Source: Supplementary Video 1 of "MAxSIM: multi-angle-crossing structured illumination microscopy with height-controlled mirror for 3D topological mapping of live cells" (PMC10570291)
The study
The authors build a microscope that scans the angle of the excitation beam beneath a mirror held above the cells. The resulting interference is fitted pixel by pixel to calculate the height of the labelled plasma membrane.

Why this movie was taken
It is the live-cell test of the method. A live SKBR3 cell (human breast cancer line overexpressing HER2) has its membrane stained with WGA-Alexa 555; the text describes the basal surface. The single panel is a computed 3D surface, not raw fluorescence; colour appears to encode height, but no colour key is printed. All fitted heights are kept, whatever the fit quality, so some pixel-scale roughness may be fitting noise. Ten reconstructions; the printed clock runs from 1.45 to 14.50 s, about 1.45 s apart. The text instead gives 1.9 s per map for this video, so the match rests on file order and caption. Scale bar 2 µm. It is not stated whether the outline is the cell edge or a crop.

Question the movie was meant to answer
What does the membrane height map of a live cell look like over several seconds, and does it change?

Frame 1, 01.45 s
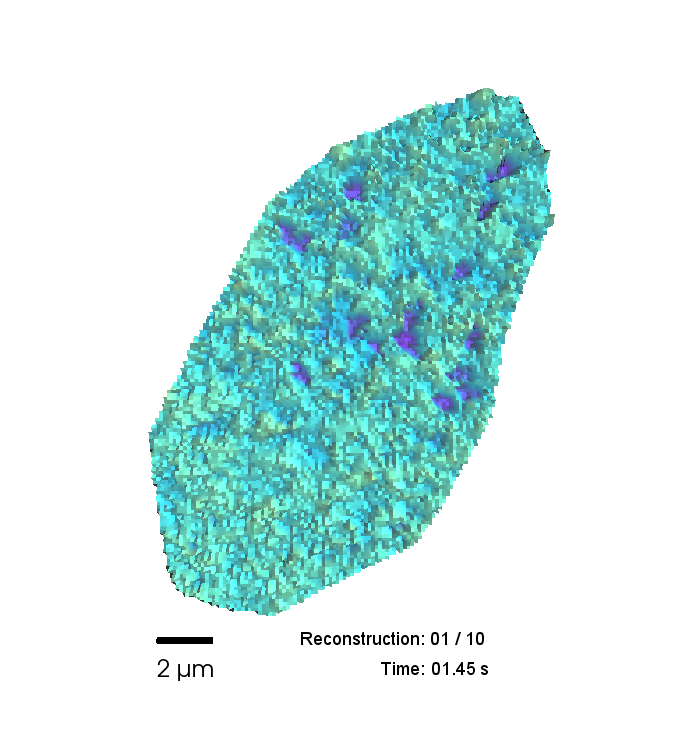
The basal plasma membrane of this SKBR3 cell is a thin lipid bilayer coated in sugar-bearing proteins and backed by an actin cortex. WGA binds sialic acid and N-acetylglucosamine on that coat, so the map follows the labelled glycocalyx, not HER2 specifically. In adherent cells generally, integrin contacts hold the membrane tens of nanometres from the substrate. Between contacts, the thick glycocalyx, cortical tension and thermal motion let it bow away, while actin assembly and endocytosis reshape it over seconds. The experiment asks whether such relief can be mapped in a living cell, and whether it changes within about 15 s.

At this first time point most of the mapped membrane lies within a similar height range, as expected of a spread, supported basal surface. About a dozen discrete patches, mostly 0.6 to 1.5 µm long with one near 2 µm, depart sharply from it; they cluster in the middle and toward one end, while the other end has almost none. In the rendered relief they are pits, not bumps, and the height key of the paper's other live SKBR3 map puts their end of the scale at low h. If h counts upward from the substrate, which is not stated, they would be places where the membrane dips toward the glass, such as close contacts; labelled endosomes just inside the membrane should then pull the fit the other way. A fixed local bias in the fit remains possible. The mapped area, 20 by 10 µm with straight sides, is probably a crop of a larger cell.

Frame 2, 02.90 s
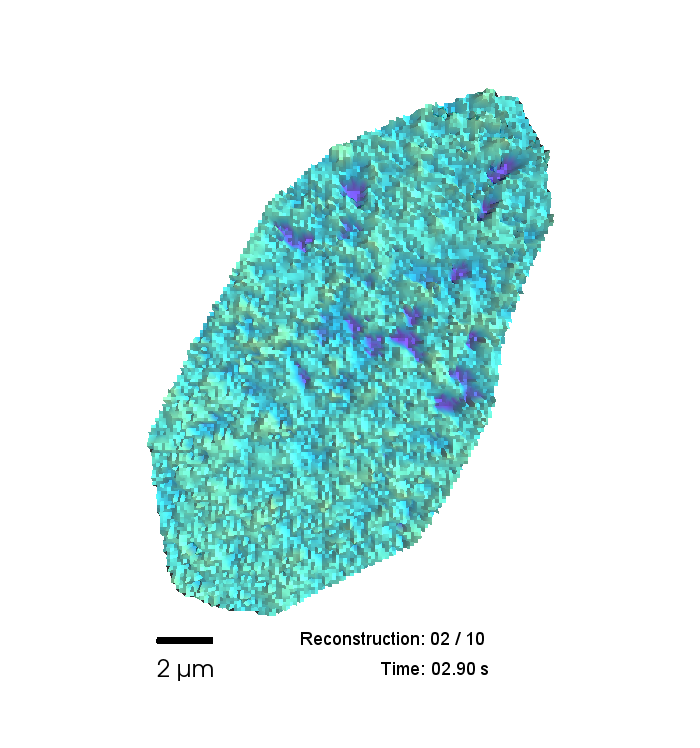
The membrane keeps its main relief over this 1.45 s step, so something is probably holding it in place. Nearly all the strongly displaced patches recur at the same sites, and so does much of the finer texture between them (correlation about 0.8 with the previous map). Fresh fitting noise in each map would repeat neither. Free thermal undulations are also too fast: in another cell type the membrane's own flicker relaxed within milliseconds, while slower motion followed the cortex (PMC8975244). Cortical actin, adhesions or stable membrane folds could pin the relief. Labelled endosomes carried by motors, often at around 1 µm/s, should have shifted visibly; tethered endosomes, or a bias in the fit fixed to each place, remain possible, and persistence alone cannot exclude them.

Patch shapes do change slightly. In the middle, one elongated patch now appears as two and its small neighbour is broader, while the patch nearest the smoother end has narrowed; two patches near one side now join. These changes, a few tenths of a micrometre, could be local membrane bending, but one interval cannot separate them from fitting error at patch borders.

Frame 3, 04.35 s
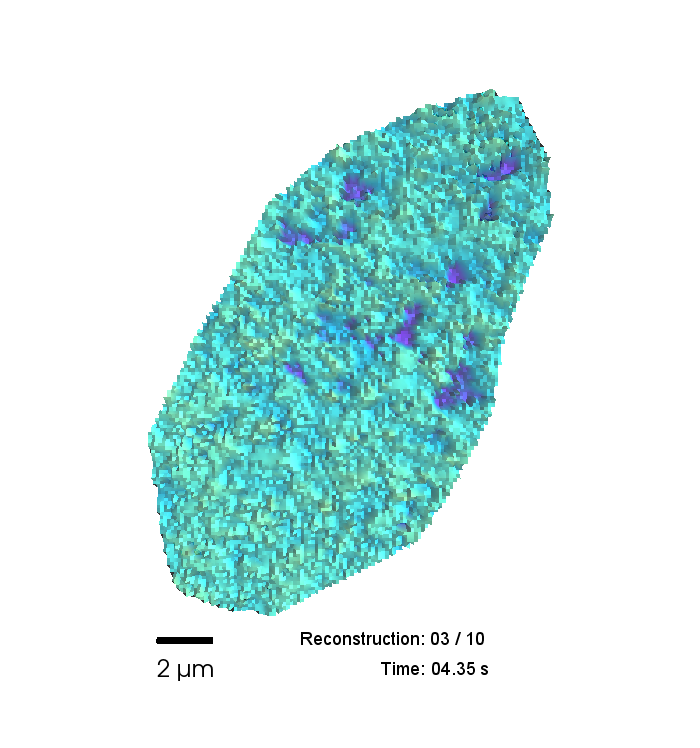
The membrane seems to keep its relief anchored at the same sites while its shape around them shifts. Most of the patches persist through a third map, about 3 s in all, which strengthens the case for pinning. In the middle, two neighbouring patches now join into one, and the tail on the side toward the smoother end returns to near the surrounding height. The two small patches beside it shrink and fade, while the pair near one side fuses more broadly. Since neighbours change in opposite directions, a uniform height offset is unlikely.

These changes span roughly 0.3 to 0.8 µm in 1.45 s. Mature focal adhesions usually remodel over minutes and clathrin pits are only about 0.1 µm wide, so neither readily explains them. Loosely held membrane bending between cortical attachments is my best guess; shifting endosomes also fit. Membrane movement during the angle scan could distort the fitted shapes, so the fading needs to continue before I call it a trend.

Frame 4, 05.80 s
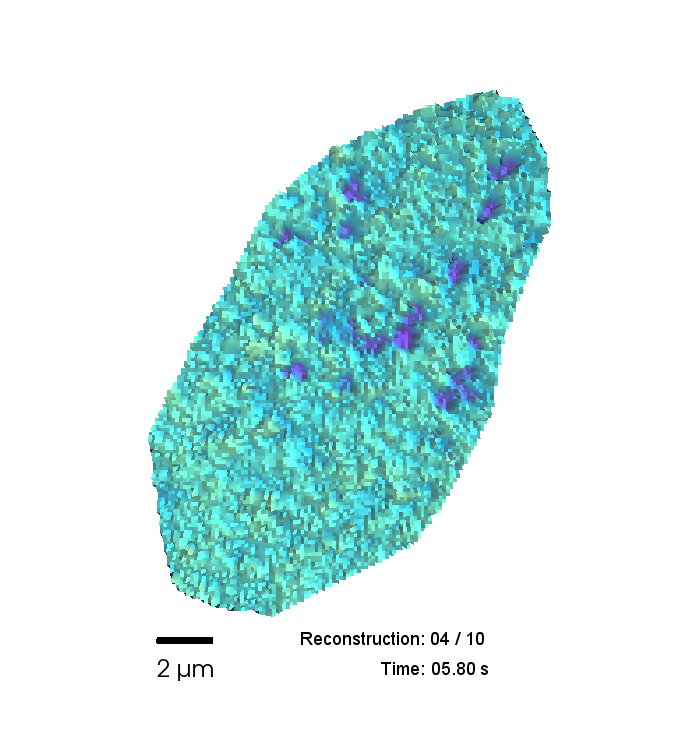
The membrane keeps its pinned sites for a fourth map, now spanning about 4.4 s, while the relief around them is reshaped locally. One of the two central patches that had faded is pronounced again, more than doubling in area to about 0.5 µm², and relief now links it to the large central patch beside it. The other stays faint, so its fading has not reversed. The joined pair near one side shrinks by about 15% but remains connected.

A patch that fades and returns within two maps does not fit a vesicle leaving or a focal adhesion assembling, which in other cells takes minutes. My guess is that the cortex shifts locally and carries the membrane with it, perhaps by actin assembly or myosin pulling; purely thermal flicker is probably too fast to survive one angle scan. Unstable fitting at patch borders would also give reversible changes, and maps 1.45 s apart are too sparse to time the motion. Elsewhere, the outer patch opposite the pair loses more than half its area while a patch toward the patch-rich end lengthens, so the changes remain local.

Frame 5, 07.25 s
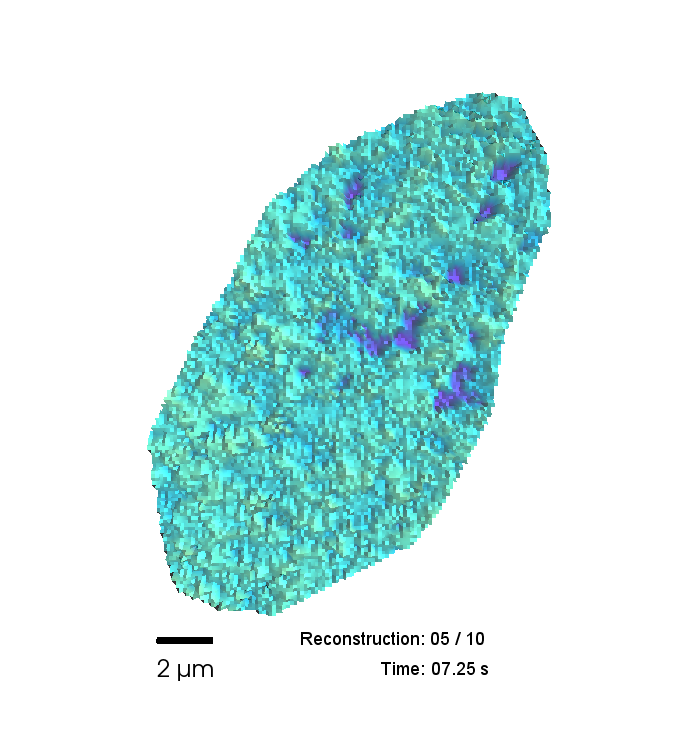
The membrane now loses relief at most of its pinned sites at once, without losing the sites themselves. Patches at the patch-rich end, near the opposite side and in the middle all shrink, and the combined patch area falls by about 15%. The patch nearest the smoother end shrinks most, from about 0.8 to 0.4 µm long. Two sites go the other way: the pair near one side fuses into one branched patch, and the relief linking the two larger central patches deepens. The main sites have lasted 5.8 s, as expected if cortex or adhesions pin them.

A passing rise in cortical tension could flatten many dips together, but it would have to spare the two that grew, so local changes in cortical attachment fit at least as well. The finer texture between patches has also become smoother, its height spread about 16% narrower than at the start. That could be gradual flattening of the membrane or a slow change in the fit. Opposite the pair, one patch loses its outer part while its inner part strengthens, an apparent shift of about 0.5 µm. That could be membrane bending or a labelled endosome moving.

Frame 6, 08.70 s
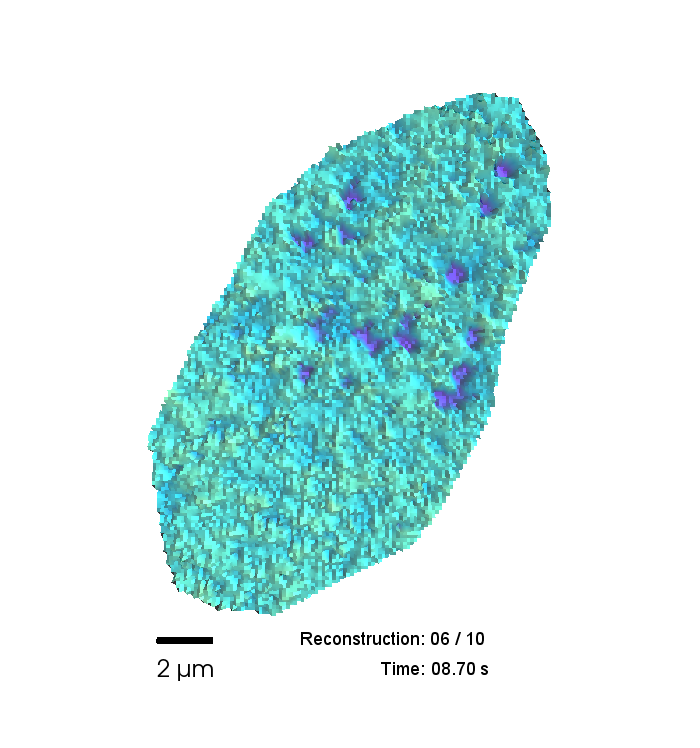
The membrane redistributes its relief among the same fixed sites, now mapped across 7.25 s: large patches contract while small ones grow. The two larger central patches lose the relief that linked them, and one of them shrinks by about a third. The branched pair near one side loses its outer arm and keeps only a narrow neck. Meanwhile the patch nearest the smoother end regrows to about 0.6 µm, and weak relief beside the central patches and a small patch near the edge both strengthen.

Because losses and gains nearly cancel, the total patch area hardly changes, so this is neither a uniform height offset nor a further general flattening. Membrane held by separate cortical attachments could exchange relief in this way if the cortex loosened at some sites and tightened at others; fitting changes at patch borders remain an alternative.

The patch opposite the pair that seemed to shift by 0.5 µm stays at its new place and broadens by more than half. That weakens the case for a travelling endosome and favours local bending or a tethered one.

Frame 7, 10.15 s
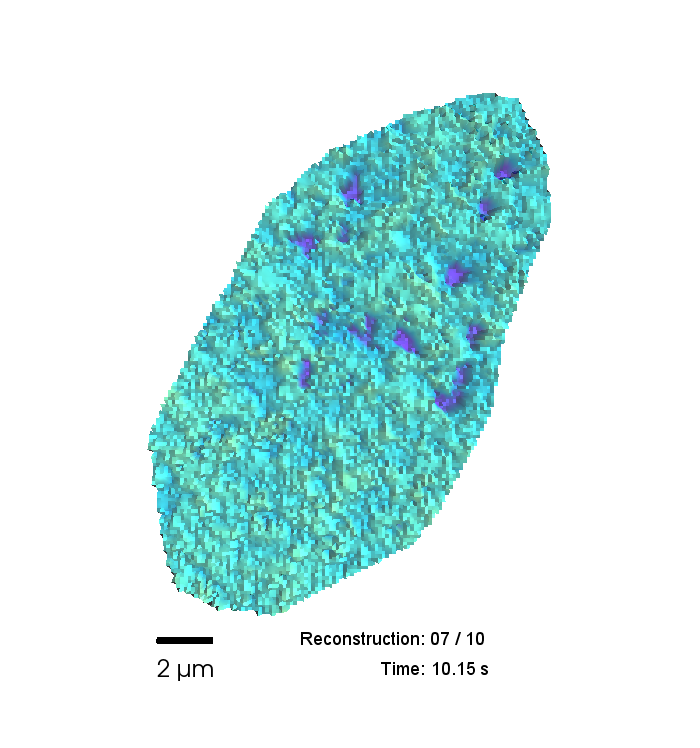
The membrane still reshapes around the same pinned sites, now mapped across 8.7 s, with neighbours changing independently. The patch nearest the smoother end lengthens to about 1 µm while staying narrow. The pair near one side continues to shrink, for a second map running, and is barely connected. The outer patch opposite the pair keeps growing, also for a second map. Changes that continue over successive maps point to slow local remodelling, as expected if the membrane follows its cortex, more than to an independent fitting error in each map.

The two larger central patches, only about 1.5 µm apart, change shape separately. One thins and becomes forked, while its neighbour becomes more compact and loses a small satellite. Weak relief beside them contracts and a faint nearby spot disappears, so small features prove less durable than the main sites. Membrane bending independently between cortical attachments is my best guess, though border fitting could contribute. No main site has moved by more than about 0.5 µm, which still favours anchored relief over freely moving endosomes.

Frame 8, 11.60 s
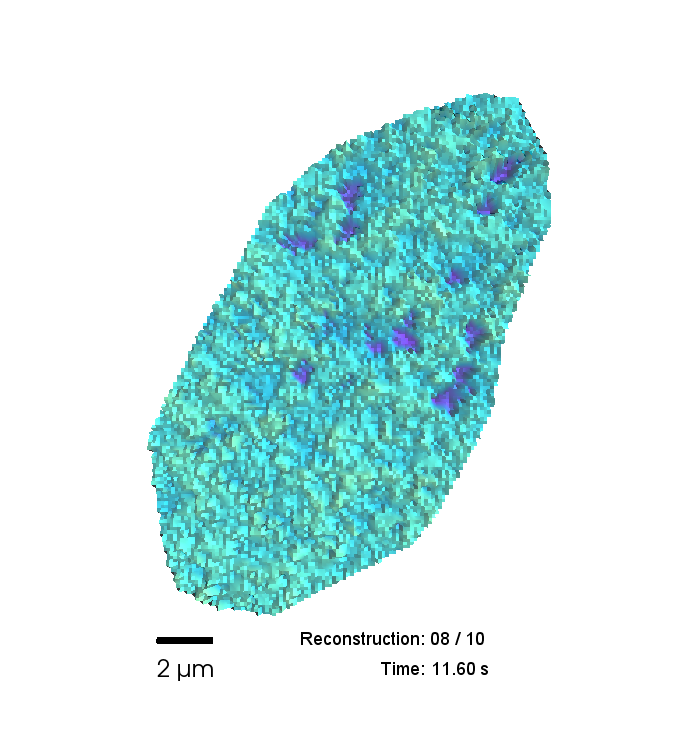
The membrane keeps its relief at most of the same main sites, now mapped across about 10 s, while neighbouring stretches again change in different ways. Near the opposite side, a weak spot strengthens to about 0.9 µm long and the patch beside it lengthens. An isolated patch between there and the pair shrinks to about half its area. A patch at the patch-rich end grows. These mixed changes fit membrane flexing locally between cortical attachments, rather than the whole basal surface rising or sinking, though fitting variation at borders remains possible.

In the middle, the forked patch loses a prong and the weak relief beside it sinks back nearly to the background, while its neighbour grows by about half and has a small satellite again. I called small features less durable last time; some are weak sites that drop out and return, and others seem to be lost. The pair near one side grows slightly but is still joined only by a narrow neck, and the patch nearest the smoother end becomes shorter and wider with little change in area. No main site visibly travels, which still favours anchored structures.

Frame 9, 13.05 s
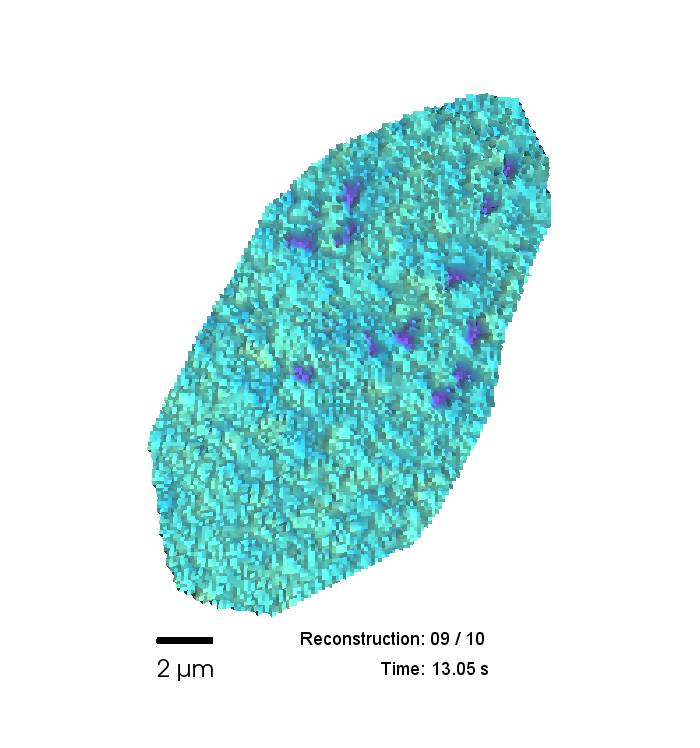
The membrane loses relief at a few large sites while most of the others hold, now across 11.6 s of mapping. The branched pair near one side splits into two compact patches, the patch nearest the patch-rich end falls from about 1.2 to 0.7 µm long, and the large central patch and its thinner neighbour both shrink. Together these account for nearly all of a 17% fall in patch area. The two patches opposite the pair, the edge patch and the patch nearest the smoother end hardly change, and the isolated patch grows, with its surroundings deepening in the same direction.

Because so many sites hold or grow, a cell-wide rise in cortical tension is a poor explanation. A map-wide height offset is also unlikely: the membrane between patches shifts very little in this step, and in the direction that would enlarge the patches. Local loosening or rearrangement of the cortex or adhesions at the affected sites is my best guess; a change in the fit at those sites remains possible.

The pair had been joined, thickly or thinly, since 2.90 s, so its split is a lasting link giving way rather than one more small fluctuation. Anchored relief with slowly changing edges remains the best reading.

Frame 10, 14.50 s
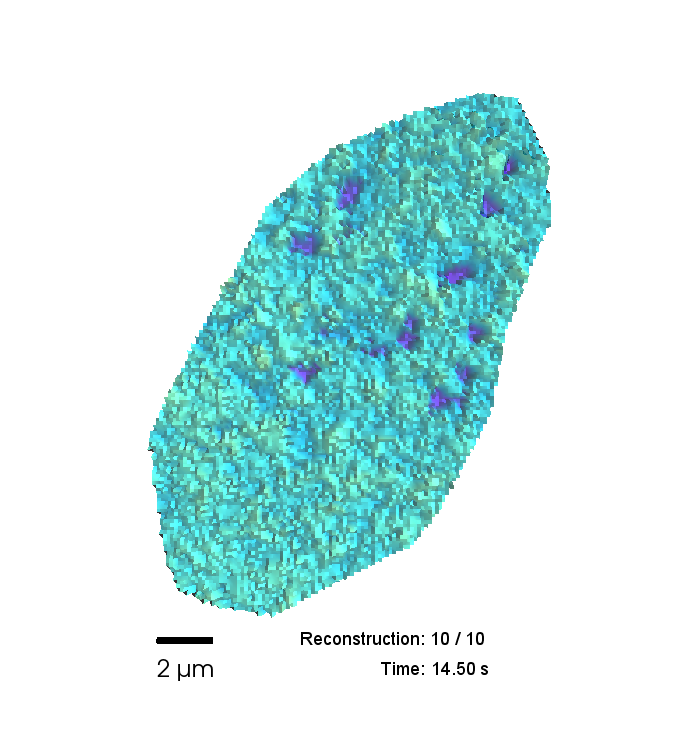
The membrane neither continues nor reverses the last losses; neighbouring stretches diverge and the total patch area stays nearly level. The isolated patch widens to about 1.2 µm, two patches at the patch-rich end grow, and the lower patch of the pair near one side extends an arm without rejoining its shrinking partner. Meanwhile, the thin central strip fades to a weak remnant, the edge patch shrinks, and the inner small patch opposite the pair breaks into scattered points.

Most main sites have now persisted for 13 s within about 0.5 µm, but the fading ones show that not every site is equally durable. Under the local gains and losses runs a slow trend. The combined patch area has fallen by about 30% from its 4.35 s peak, the height spread between patches has narrowed by about 20%, and the membrane between them has drifted slightly and steadily toward the patches' end of the scale. The fine texture has partly turned over, its correlation with the first map falling to about 0.4. Gradual flattening of the basal membrane, as its cortex or contacts rearrange, is one explanation; slow drift of the mirror or focus, or bleaching that changes the fit, could also contribute.

The best overall reading is a membrane pinned at discrete places, probably by cortex or adhesions, and slowly reshaped between them. Without a fit-error map or a stated reference for h, how much is fitting error and whether the pits lie nearer the glass remain open.

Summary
The basal plasma membrane of an adherent cell is pinned by adhesions and actin cortex, and follows the cortex as it rearranges. WGA labels its sugar coat, so these maps follow the glycocalyx-bearing surface. At 1.45 s most of this SKBR3 membrane lay within a similar height range, with about a dozen pits, mostly 0.6 to 1.5 µm long, in the middle and toward one end.

Most sites persisted to 14.50 s within about 0.5 µm, and much of the finer texture between them also repeated from map to map. Shapes changed locally, often over several maps. The pair near one side joined at 2.90 s, was broadest at 4.35 s, kept only a narrow neck from 8.70 s and split at 13.05 s. A central site was faint at 4.35 s, strong from 5.80 to 8.70 s and a weak remnant at 14.50 s. Many patches shrank together at 7.25 s, and a few large ones at 13.05 s. Overall, patch area fell by about 30% from its 4.35 s peak and the membrane between patches became smoother. Anchored relief that is slowly reshaped is my best reading; anchors were not labelled, and tethered endosomes or fixed fitting bias remain possible.

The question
The movie answers it partly. The membrane map shows a broadly even basal surface with discrete, strongly displaced patches. Their recurrence in most maps, clear when comparing 1.45 and 14.50 s, makes random noise an unlikely source of the main relief. The map does change. The side pair at 4.35, 8.70 and 13.05 s and the central site at 4.35, 7.25 and 14.50 s show this best, with lateral changes of roughly 0.3 to 0.8 µm. Patch areas tend to carry over from map to map, unlike independent error in each map. Whether all of the change is membrane movement is unresolved, because poor fits were kept, motion during each scan could distort heights, and slow mirror or focus drift or bleaching could add to the steady trend. The pits lie at the low end of the height scale printed on the paper's other live map, so they may be nearer the glass, but the reference for h is not stated and amplitude is unknown. The conflicting map interval leaves rates uncertain.

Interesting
1. The membrane at one end, about a third of the mapped area, stayed free of strong patches in all ten maps. Adhesion or cortex may be organised differently there. The asymmetry is clear, its cause a guess; the straight-sided outline is probably a crop, so it may not reflect whole-cell polarity. Mapping whole cells with paxillin, clathrin and F-actin labels would test this; long-lived clathrin plaques on adherent surfaces (PMC2731173) are another possible anchor.

2. Patch sites differed in durability: most lasted, while the weak relief beside the central patches was largely gone by 11.60 s and the inner small patch opposite the pair nearly vanished by 14.50 s. Strong and weak anchors could explain this, as could tethered endosomes. I am moderately sure of the difference, not its cause. Longer movies with adhesion and endosome markers, plus mild actin disruption, could separate these.

3. The relief flattened gradually while neighbouring patches often changed in opposite directions, suggesting local cortical control on top of a slow general change. The trend is clear in the maps, but my confidence that it is biological is low. Fixed cells mapped in the same way, with fit errors, would show how much is drift or bleaching; inhibiting myosin or loosening membrane-cortex links would test the mechanism.

